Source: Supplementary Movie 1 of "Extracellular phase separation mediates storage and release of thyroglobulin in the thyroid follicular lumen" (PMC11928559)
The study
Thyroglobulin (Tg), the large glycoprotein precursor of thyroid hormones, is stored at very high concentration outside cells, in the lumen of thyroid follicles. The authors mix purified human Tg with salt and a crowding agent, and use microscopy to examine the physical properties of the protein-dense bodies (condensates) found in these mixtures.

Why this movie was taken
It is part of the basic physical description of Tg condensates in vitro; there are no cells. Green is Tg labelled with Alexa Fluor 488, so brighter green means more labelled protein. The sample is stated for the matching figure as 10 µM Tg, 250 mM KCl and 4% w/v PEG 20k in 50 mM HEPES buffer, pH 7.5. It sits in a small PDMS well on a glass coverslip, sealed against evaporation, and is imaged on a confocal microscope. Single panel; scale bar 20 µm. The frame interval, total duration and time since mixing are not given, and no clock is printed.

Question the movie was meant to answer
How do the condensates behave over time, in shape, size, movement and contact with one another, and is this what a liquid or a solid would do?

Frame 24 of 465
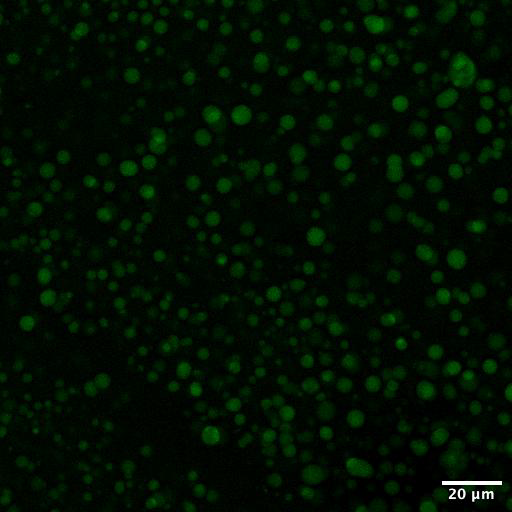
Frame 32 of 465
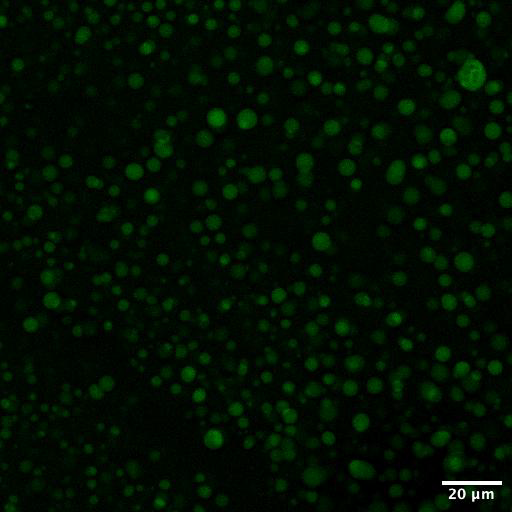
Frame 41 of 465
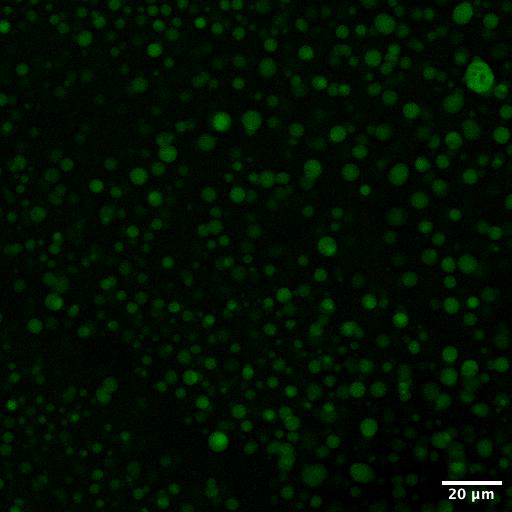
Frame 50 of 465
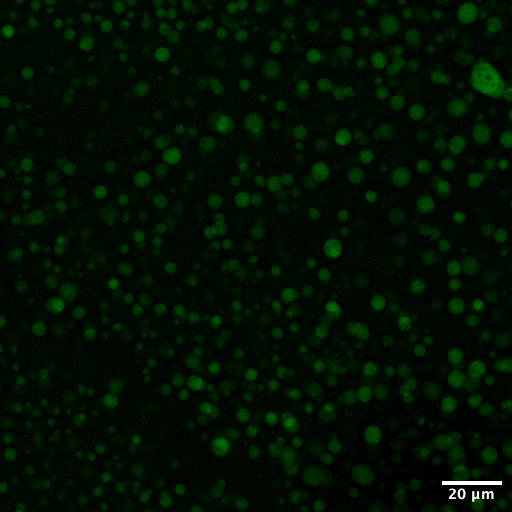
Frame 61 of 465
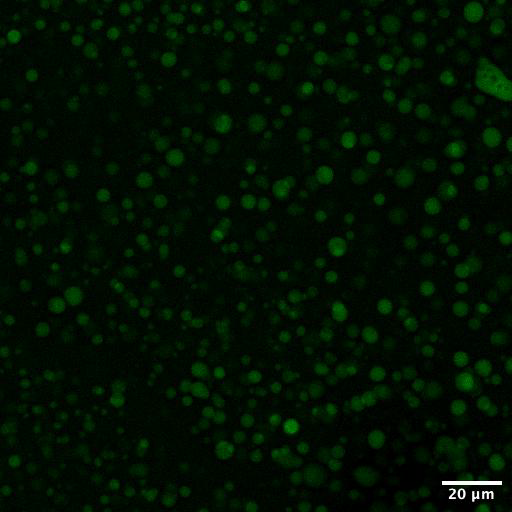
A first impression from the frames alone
Rounding of merged thyroglobulin drops slows several-fold during one recording. Seen: the early doublet goes from peanut to nearly round in about 25 frames. Similar-sized late mergers need most of a 50-100 frame interval, and one is still about 1.4 times longer than wide at the end. My earlier estimates were decay constants of about 12 frames early and 35-150 after frame 213. Established: rounding time scales with size times viscosity over surface tension, and some other condensates mature. Inference: Tg condensates may age from fluid to viscous or gel-like within the recording. This would matter for a protein stored as a very dense, partly insoluble colloid. Wall drag, uneven frame spacing and my choice of events are real alternatives.

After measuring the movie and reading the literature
Merging thyroglobulin drops round up more slowly
In one film of about ten minutes, merging drops of the thyroid protein thyroglobulin typically took four to five times more frames to become round late than early, as expected if drops thicken with age, although early liquid flow has not been ruled out as part of the cause.

Two tests are missing: a synthetic-drop check of detection bias and a regression adjusting for drop speed returned no output. The cause below is therefore inferred.

Liquid drops that touch merge and pull themselves round. For a fixed size, the time needed reflects viscosity relative to surface tension. The first reader proposed that thyroglobulin drops round more slowly as the recording proceeds. In this one movie they do.

To recover the missing clock, I matched drop positions from Fig. 2C to the file. All five panels fit frames 206-326 at one field position, giving an even 1.3 s per frame there. Frames 1-205 are assumed to share it.

I segmented and tracked all drops and selected smooth mergers by rule, requiring projected area to be retained. Of 45 steadily rounding mergers, 7 of 7 starting before frame 60 had time constants of 33 s or less, while 14 of 20 starting from frame 230 on were slower than that. Median time per micrometre of radius went 5.2, 10.5, 14.6, 24.1, 20.7 s/um (rho 0.58, p=3e-5). Watching 85 events for the same 15 frames gives a fivefold fall in size-scaled rate, without significant change in starting elongation or size. The named events agree.

Some measurements count against a simple story. Six of 20 later mergers are as fast as early ones. The rounding set does not slow further after frame 230. Most slowing happens while collective drift is falling fastest (1.20 to 0.42 um per 6.5 s), mostly before the calibrated section. Flow could therefore have hurried or mimicked early rounding.

Ageing is still the best explanation. The paper's photobleaching plateau falls from 0.60 fresh to 0.19-0.29 at about 20 minutes and 0.048 at one hour. Steady drop brightness argues against strong bleaching, and little-changed motion relative to neighbours against jamming. Laser damage and drag near glass are untested. Late drops still fuse, so gelation within this movie is not shown. The other two movies show dissolution at low magnification and cannot repeat the test.

The paper reports ageing but uses fusion only as proof of fluidity, and I found no plot of rounding against age. Its example merger comes from mid-recording. Slowed or arrested fusion in maturing drops is known or predicted elsewhere. What is left is a new measurement, in one protein and one movie, that agrees with a stated conclusion: a new case of a known kind. Optical-tweezer fusions at fixed ages, away from glass and in unexposed samples, would settle the cause.

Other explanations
1. Flow or projection makes early events look fast (0.2). For: drift drops sixfold, 1.20 to 0.21 um per 6.5 s, mostly when rounding slows. Against: projected area is kept, and tracked crops show necks filling. Not excluded; the speed-adjusted test failed to run.
2. Drag from glass or neighbours as drops settle (0.1). For: background haze rises from 9 to 17. Against: motion relative to neighbours falls only from 0.57 to 0.42 um per 6.5 s, though this includes localisation noise. Height is unknown.
3. Laser-driven crosslinking (0.06). Mean drop brightness is steady at 34-37 units, so bleaching is slight, but no unexposed control exists. It would be real stiffening with another cause.
4. Uneven interval or chosen events (0.04). Events were selected by rule and frames 206-326 are even. Frames 1-205 are not calibrated; frame-to-frame similarity changes smoothly with no step and relative motion changes too little for a several-fold interval change (inference).

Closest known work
Nearest opened: PMC11928559 (source): same protein and same direction of ageing, by photobleaching at three ages; no fusion time against age. Left as new: the size-scaled slowing of rounding in its Movie 1, and the finding that its example merger is from mid-recording.
PMC11794139 (opened), tick glycine-rich protein: aspect-ratio fits of fresh fusion (tau ~3 s), photobleaching recovery ~49% at 0.5 h vs ~2% at 18 h, arrested coalescence in clusters at 5.5 h; no continuous slowing over minutes in the passages read.
PMC8924231 (opened): simulations of maturation competing with coalescence, predicting slowed or arrested fusion; not thyroglobulin.
PMC8514506 (opening only): shear relaxation governs fusion speed; not ageing.
PMC11288893 (opening only): FUS drop surface solidifies over days to months.
Jawerth 2020 seen only as a citation in PMC8758715; rising viscosity with age there is from memory and untested here.

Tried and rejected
First-passage timing accepted many zero-duration events caused by segmentation jumps, so I replaced it with jump-free fits. Template matching first returned nothing and was rerun coarsely. The fraction of elongated objects is nearly flat (0.08-0.12), because touching and overlapping pairs are mixed in; it does not support the slowing by itself. Synthetic injection and speed-adjusted regression returned no output. Some tracked crops contain neighbours or edge effects, for example events at frames 7 and 370; I did not refit without them.

